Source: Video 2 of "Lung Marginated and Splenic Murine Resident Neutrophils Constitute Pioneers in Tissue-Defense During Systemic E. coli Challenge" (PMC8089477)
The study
The authors inject fluorescent, inactivated E. coli particles into the bloodstream of mice and use intravital microscopy of lung and spleen, tissue slices and flow cytometry to examine how neutrophils and other cells respond during the first hour.

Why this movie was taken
It is the neutrophil-depletion condition of the lung experiments. Female C57BL/6J mice, 6-8 weeks old, received anti-Ly6G antibody (100 µg, i.p.) 24 h before the E. coli injection. The lung of a living, anaesthetised mouse is filmed by confocal microscopy (25x water objective). Cyan: lung microvascular endothelium (anti-CD31). Yellow: E. coli particles. Red, where present: neutrophils (anti-Ly6G-PE). Single panel; scale bar 30 µm. The printed clock runs from 0:00:00 to 0:06:30 (read as h:mm:ss), 120 frames, so about 3.3 s per frame if evenly spaced. Time is counted from the start of imaging; the exact moment of injection relative to it is not given. The file caption is empty; identification rests on the file name and text.

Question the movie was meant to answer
When neutrophils are depleted, do E. coli particles associate with the lung endothelium, where, and what happens to them over time?

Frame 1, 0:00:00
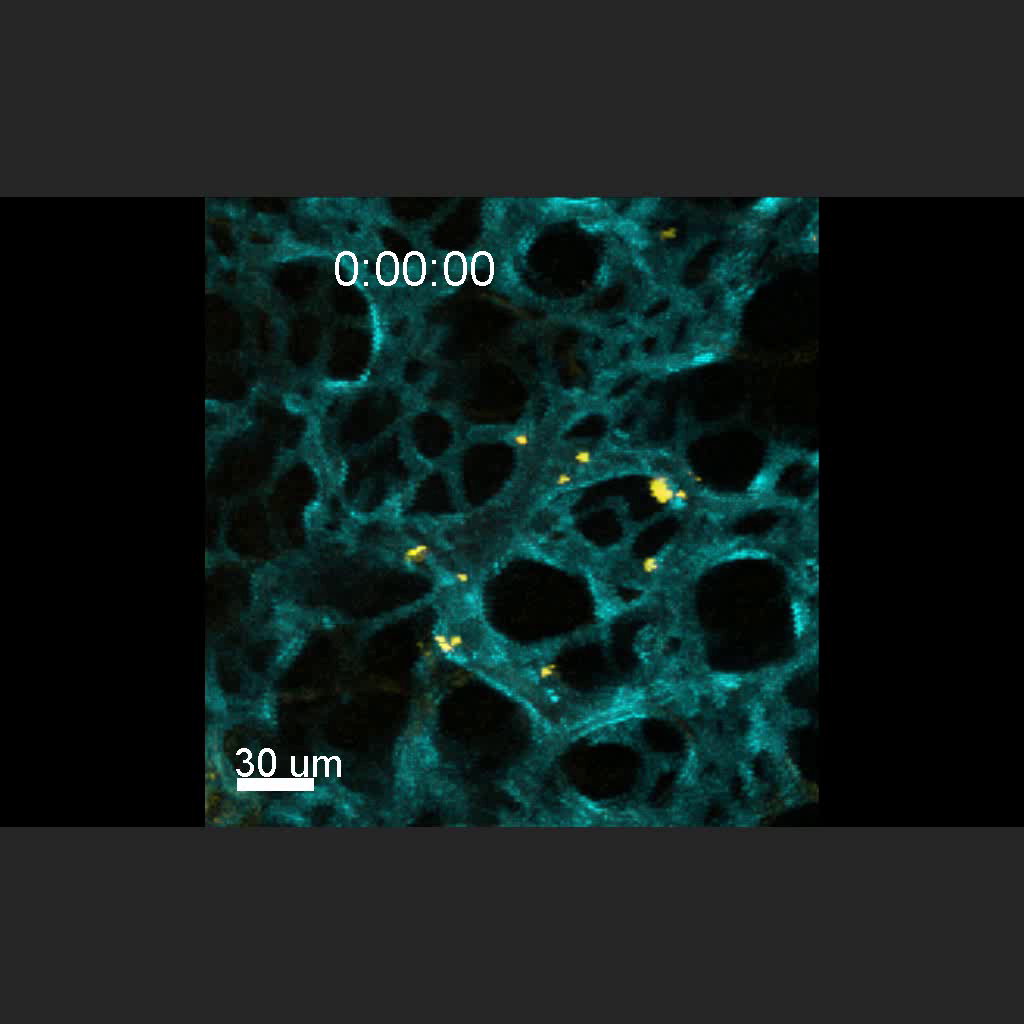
The lung's alveolar capillary bed is filmed here in a living mouse, with CD31 marking the endothelium that lines its vessels. The larger unlabelled spaces, some about 40 µm across, are probably alveolar airspaces; the smaller gaps may be tissue islands between capillaries. A broader endothelial band running between the alveoli may be a small vessel collecting from or feeding this mesh. Blood normally crosses these narrow segments within seconds, while neutrophils, which must deform to pass, linger as a marginated pool known to capture circulating bacteria. Anti-Ly6G was given to remove that pool, so the experiment asks whether the endothelium, or other cells, can hold E. coli particles without it.

E. coli particles have already reached the microcirculation: roughly a dozen deposits lie on or beside CD31-positive walls, several along the broader band and others at septal edges. Most are a few micrometres across, but one near 8–10 µm is probably a cluster, formed either in the blood or at a capture site. No Ly6G-positive neutrophils are evident, consistent with depletion, although the depleting antibody could also mask Ly6G from the stain. A single frame cannot separate adhesion from passage, or surface attachment from uptake; particles that keep their positions while blood flows would indicate retention.

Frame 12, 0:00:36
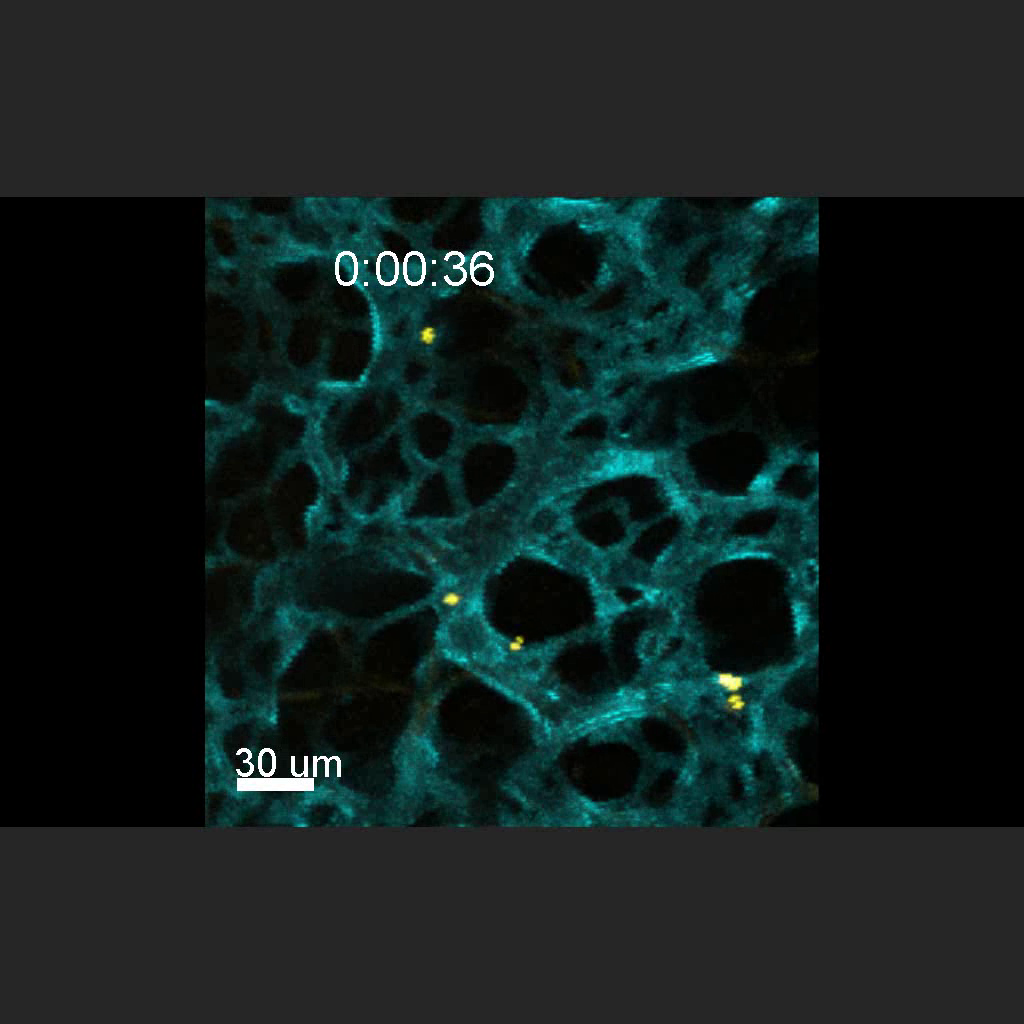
Most of the E. coli particles are passing through the capillary bed, not being held by it. Almost all those present at the start, including the large cluster, had left their sites within about 7 s, further batches appeared and left by 13 s, and at 20 s the mesh was nearly empty. The CD31-labelled vessels kept their outline throughout, so a focus shift is an unlikely cause; flow probably carried the particles on. The earlier "deposits" are therefore better read as mostly particles in transit or only briefly arrested.

New particles then arrived at different septa, so the blood still delivers them, alone or perhaps bound to unlabelled cells. One bright clump below the large rectangular airspace is a possible exception: it has stayed on a CD31-bright stretch of wall, shifting only about 3 µm, from 26 to 36 s, with a second particle now next to it. This could be lodging in a narrow segment, weak endothelial adhesion, or capture by an unlabelled cell such as a monocyte. Ly6G-positive cells remain undetected, and ten seconds is too short to call stable retention.

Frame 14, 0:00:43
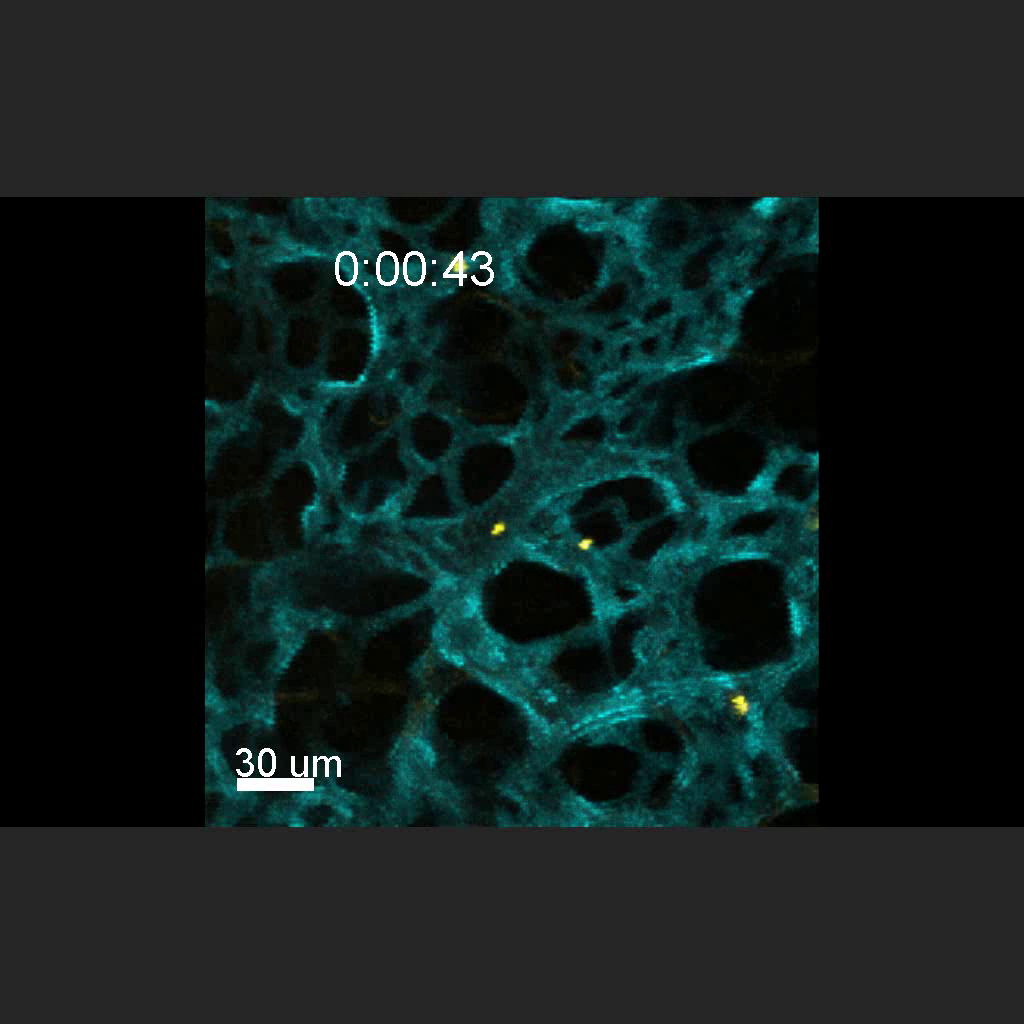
The capillary bed is still exchanging its E. coli particles within one frame interval, about 3 s, with one apparent exception. The three particles elsewhere at 36 s were gone by 39 s, when others had appeared on the septa of the divided alveolus. Those had left in turn by 43 s, replaced by single particles at new sites, including the broad vessel band. Their compact shapes may reflect slow passage or brief pauses at narrow segments, but individual paths cannot be linked at this frame rate.

The bright clump I flagged as a retention candidate detached or moved on between 36 and 39 s, so its arrest was transient. Its smaller neighbour, below the rectangular airspace, now appears to stay within about 2 µm for 7 s, although the clump shifting into that place is not excluded. Lodging, weak endothelial adhesion or an unlabelled phagocyte could each explain this hold. No Ly6G-positive cell is visible there.

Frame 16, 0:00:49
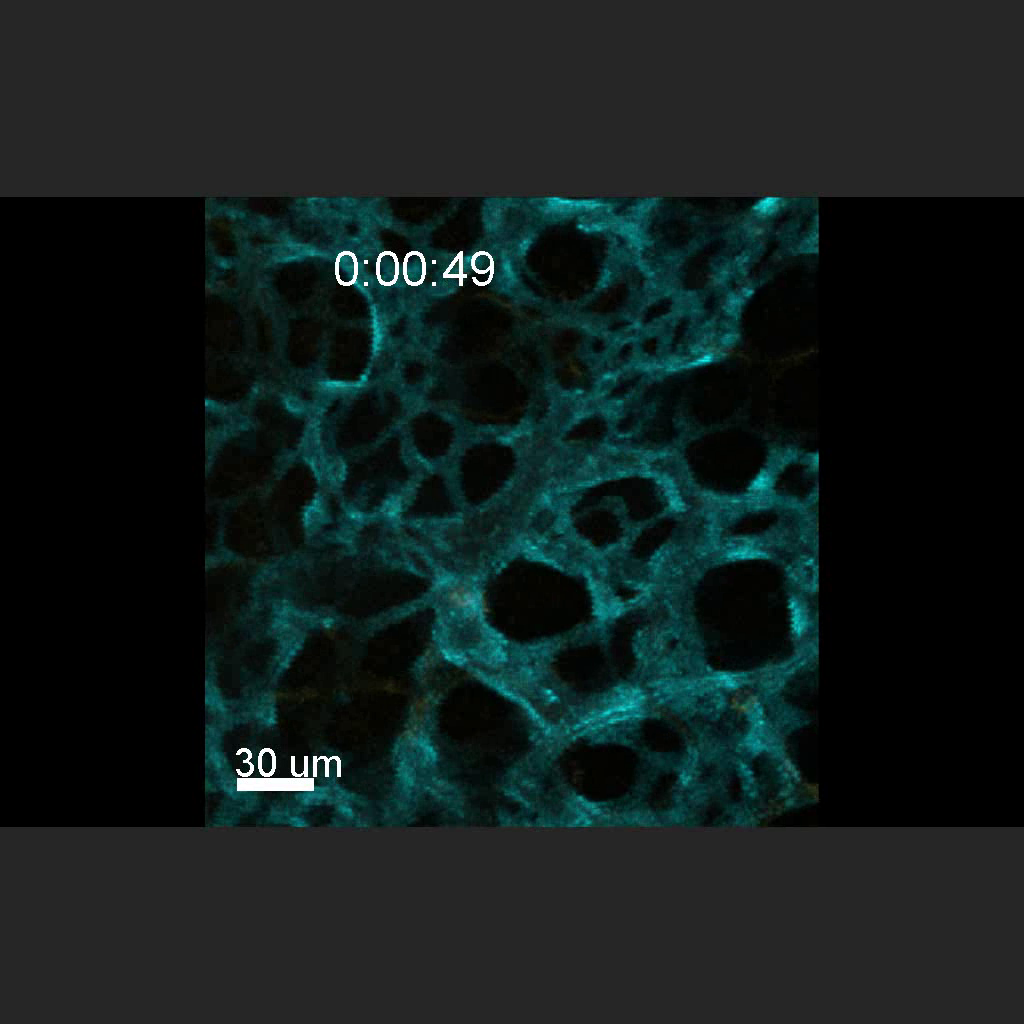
The capillary bed has now lost its best retention candidate, so no bright E. coli particle is left in view at 49 s. The particle below the rectangular airspace kept its place through 46 s, about 10 s since 36 s, and looked more broken up before its bright signal vanished by 49 s, leaving only a dim trace. It was probably a brief lodging or weak adhesion that flow overcame. Slight displacement out of the focal plane, with an unlabelled cell or tissue movement, remains possible; the trace could be a remnant.

The other particles present at 43 s had left by 46 s. A bright clump about 7 µm across, newly seen at an upper septum, was gone by 49 s, so even aggregates are not necessarily trapped.

A faint, diffuse, reddish patch now lies beside the central airspace. It could be an out-of-focus particle or a weakly Ly6G-positive cell, but one frame cannot establish a residual neutrophil.

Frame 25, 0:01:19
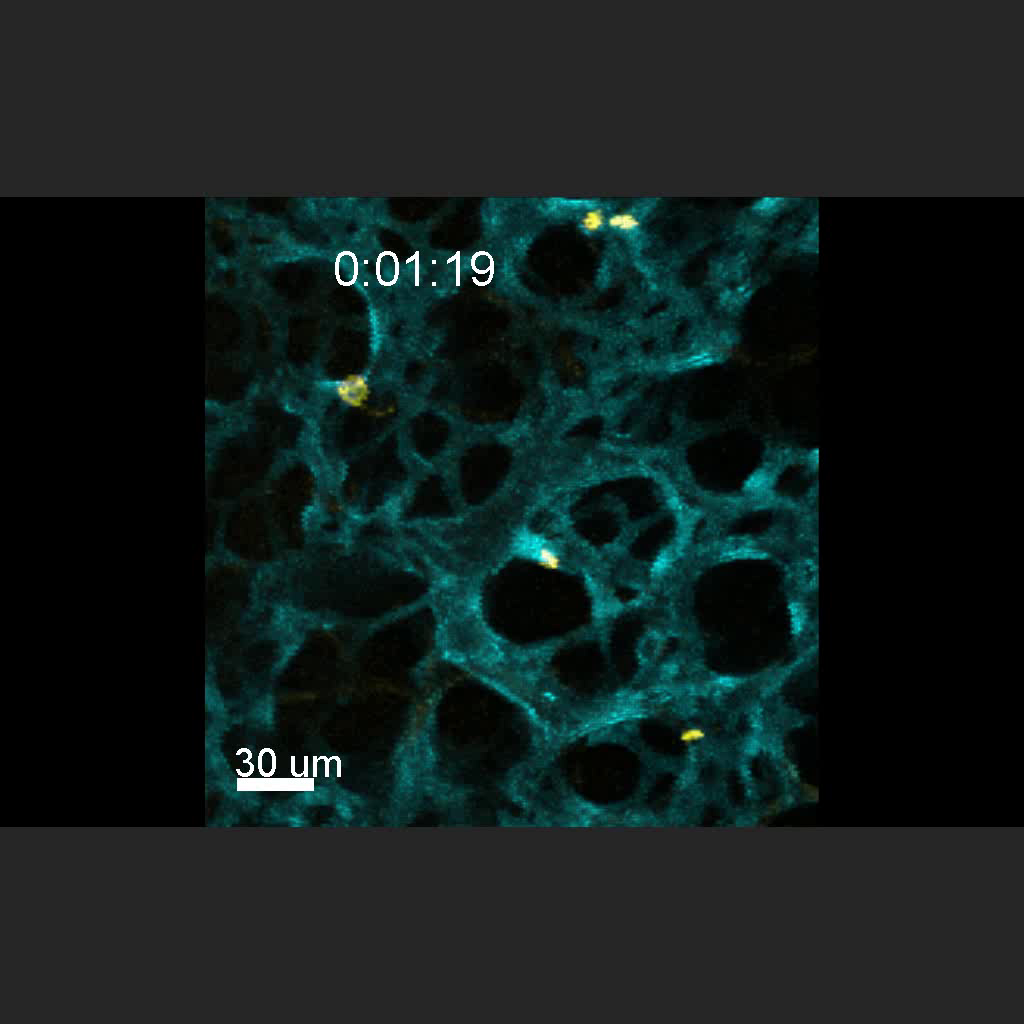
The capillary bed still lets most E. coli particles pass, but a new candidate for retention has appeared on the upper wall of the central airspace. Until 1:09 particles came mostly singly or in pairs and changed site between frames, including an 8 µm clump seen only at 0:56. At 1:12 two lay against an unusually CD31-bright patch about 15 µm long; at 1:19 the patch is still there, with one bright deposit about 4 µm from its earlier place. Platelets and many leukocytes also carry CD31, so this may be a platelet aggregate or unlabelled leukocyte holding bacteria. A local endothelial fold is another possibility. A similar brightening above the divided alveolus from 1:02 to 1:15 has given way to one along that alveolus's right wall, as a moving CD31-bearing object would do.

At 1:19 larger deposits also sit at upper septa, and one round, mottled deposit about 12 µm across is cell-sized. It could be a loose aggregate or a phagocyte, perhaps a monocyte, carrying particles.

The reddish patch was gone by 0:52, so it gives no support for a resident neutrophil.

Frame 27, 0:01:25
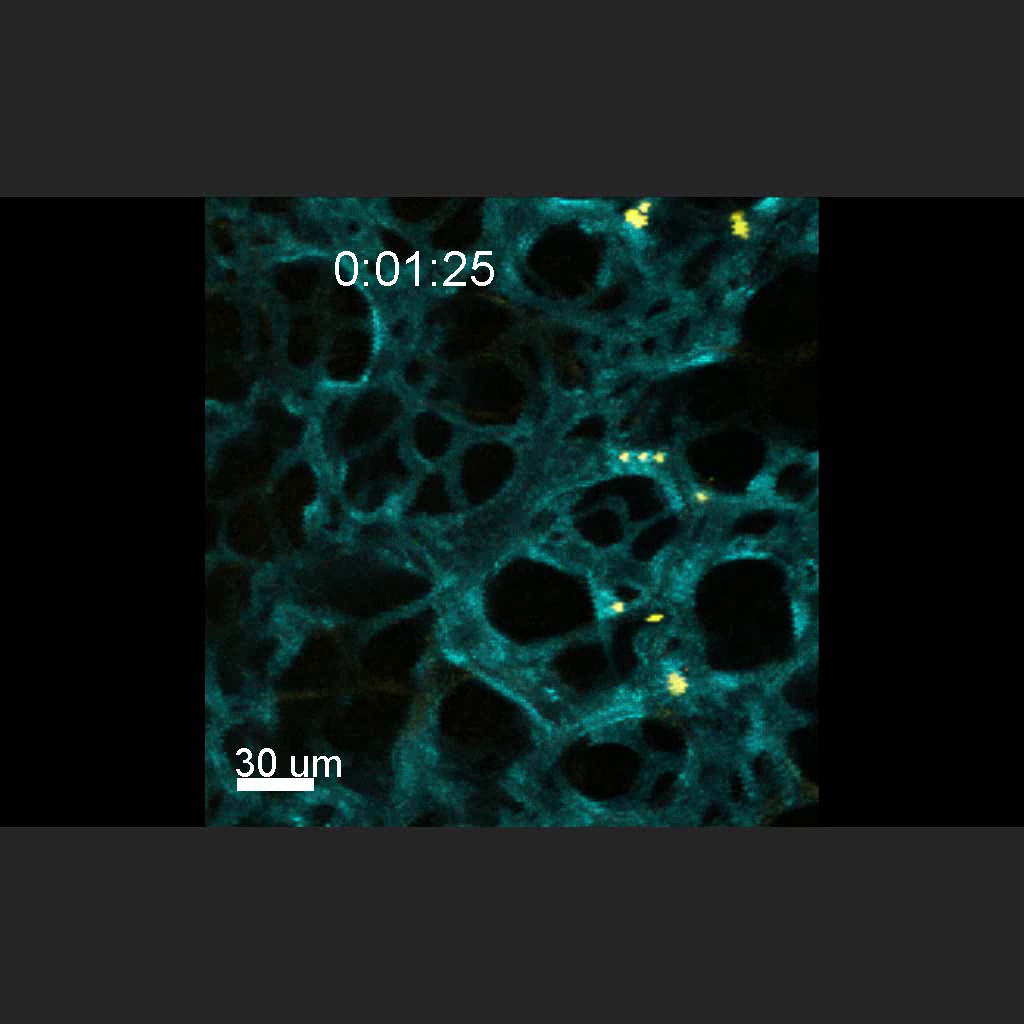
The capillary bed has released its best retention candidate along with the CD31-bright patch that held it. The bacterial deposit crept steadily along the central airspace's upper wall, about 7 µm from 1:12 to 1:22, and both had vanished by 1:25 while the surrounding wall looked unchanged. A slow creep and joint departure after about 10 s argue against a fixed endothelial fold. They fit a CD31-bearing platelet aggregate or leukocyte that slowed here and then moved on, though a local shift in depth is possible. The cell-sized mottled deposit had left by 1:22, so it too was mobile.

New brief holds are appearing. One clump at the upper septum shifted only about 5–6 µm over 6 s, consistent with slow rolling, squeezing or carriage by a cell. Another, left of the rectangular airspace's lower corner, kept its place from 1:22 to 1:25 and enlarged, possibly by gathering more particles. Three evenly spaced spots above the divided alveolus lie on a fresh CD31-bright patch, a second case of bacteria and transient CD31 signal together; they may be separate particles or one moving particle sampled repeatedly during scanning. No Ly6G-positive cell is evident.

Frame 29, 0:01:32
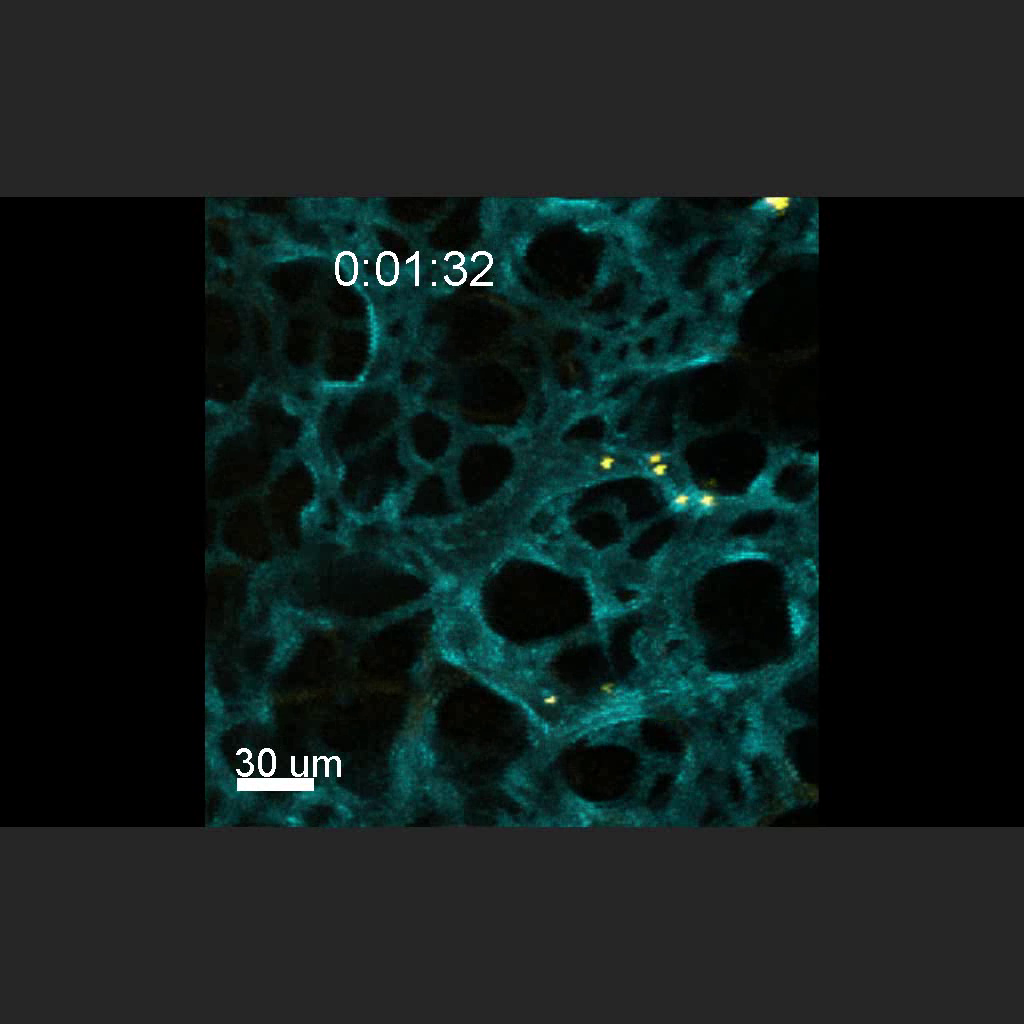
The capillary bed continues to clear most E. coli particles, but it has a new retention candidate in the septum beneath the alveolus to the right of the divided one. A small particle there has stayed within about 2 µm from 1:25 through 1:32, and a second now lies roughly 10 µm from it along the same wall. Weak endothelial adhesion, lodging or an unlabelled cell could hold it, and seven seconds is no longer than earlier holds that ended.

The clump near the rectangular airspace, which had seemed to be growing, shifted about 4 µm by 1:28 and was gone by 1:32, so it too was released. The three spots above the divided alveolus had left by 1:28, yet others occupied the same segment at 1:32. Repeated use with emptying between suggests a well-perfused route rather than a capture site. A clump at the upper edge moved only about 4 µm from 1:28 to 1:32, perhaps rolling or carried by a cell. No Ly6G-positive cell is evident.

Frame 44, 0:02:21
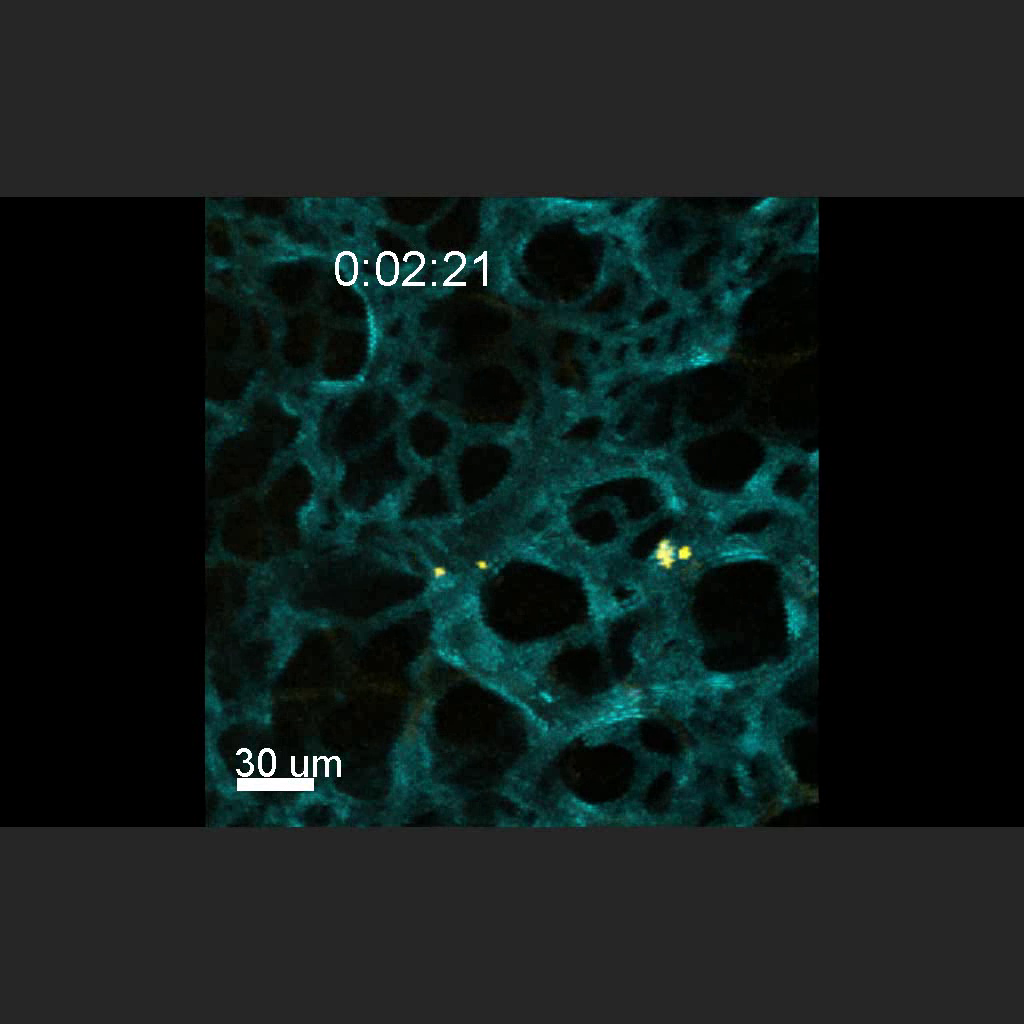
The capillary bed has released its last retention candidate, and a larger accumulation of E. coli particles is now pausing in the septum between the divided alveolus and the rectangular airspace. The pair beneath the alveolus to the right of the divided one had left its place by 1:38. Few particles were in view at 1:48 or 1:58, but four or five lay in the mesh at 1:51 and 1:55, so bacteria still arrive in bursts only seconds apart and leave between them.

The accumulation has lasted longer than any bright hold before it. A clump arrived by 2:04, kept its place within about 1 µm to 2:11 and grew. It broke into several pieces at 2:14, was about 15 µm long at 2:18, and at 2:21 lies about 9 µm from where it began, with a smaller neighbour. If it is the same material, it has been held or has crept for about 17 s, perhaps rolling, squeezing or riding on an unlabelled leukocyte or platelet aggregate while gathering particles; replacement by new arrivals is possible.

A faint deposit a few micrometres across in the lower vessel band has stayed within about 4 µm since 1:38. Its signal resembled dim E. coli at first and is now closer to Ly6G, so a retained particle, a weakly stained cell fragment, or both together could explain it. A ring-like, cell-sized deposit beside the central airspace at 2:04 could be a particle-bearing phagocyte; it had left by 2:08.

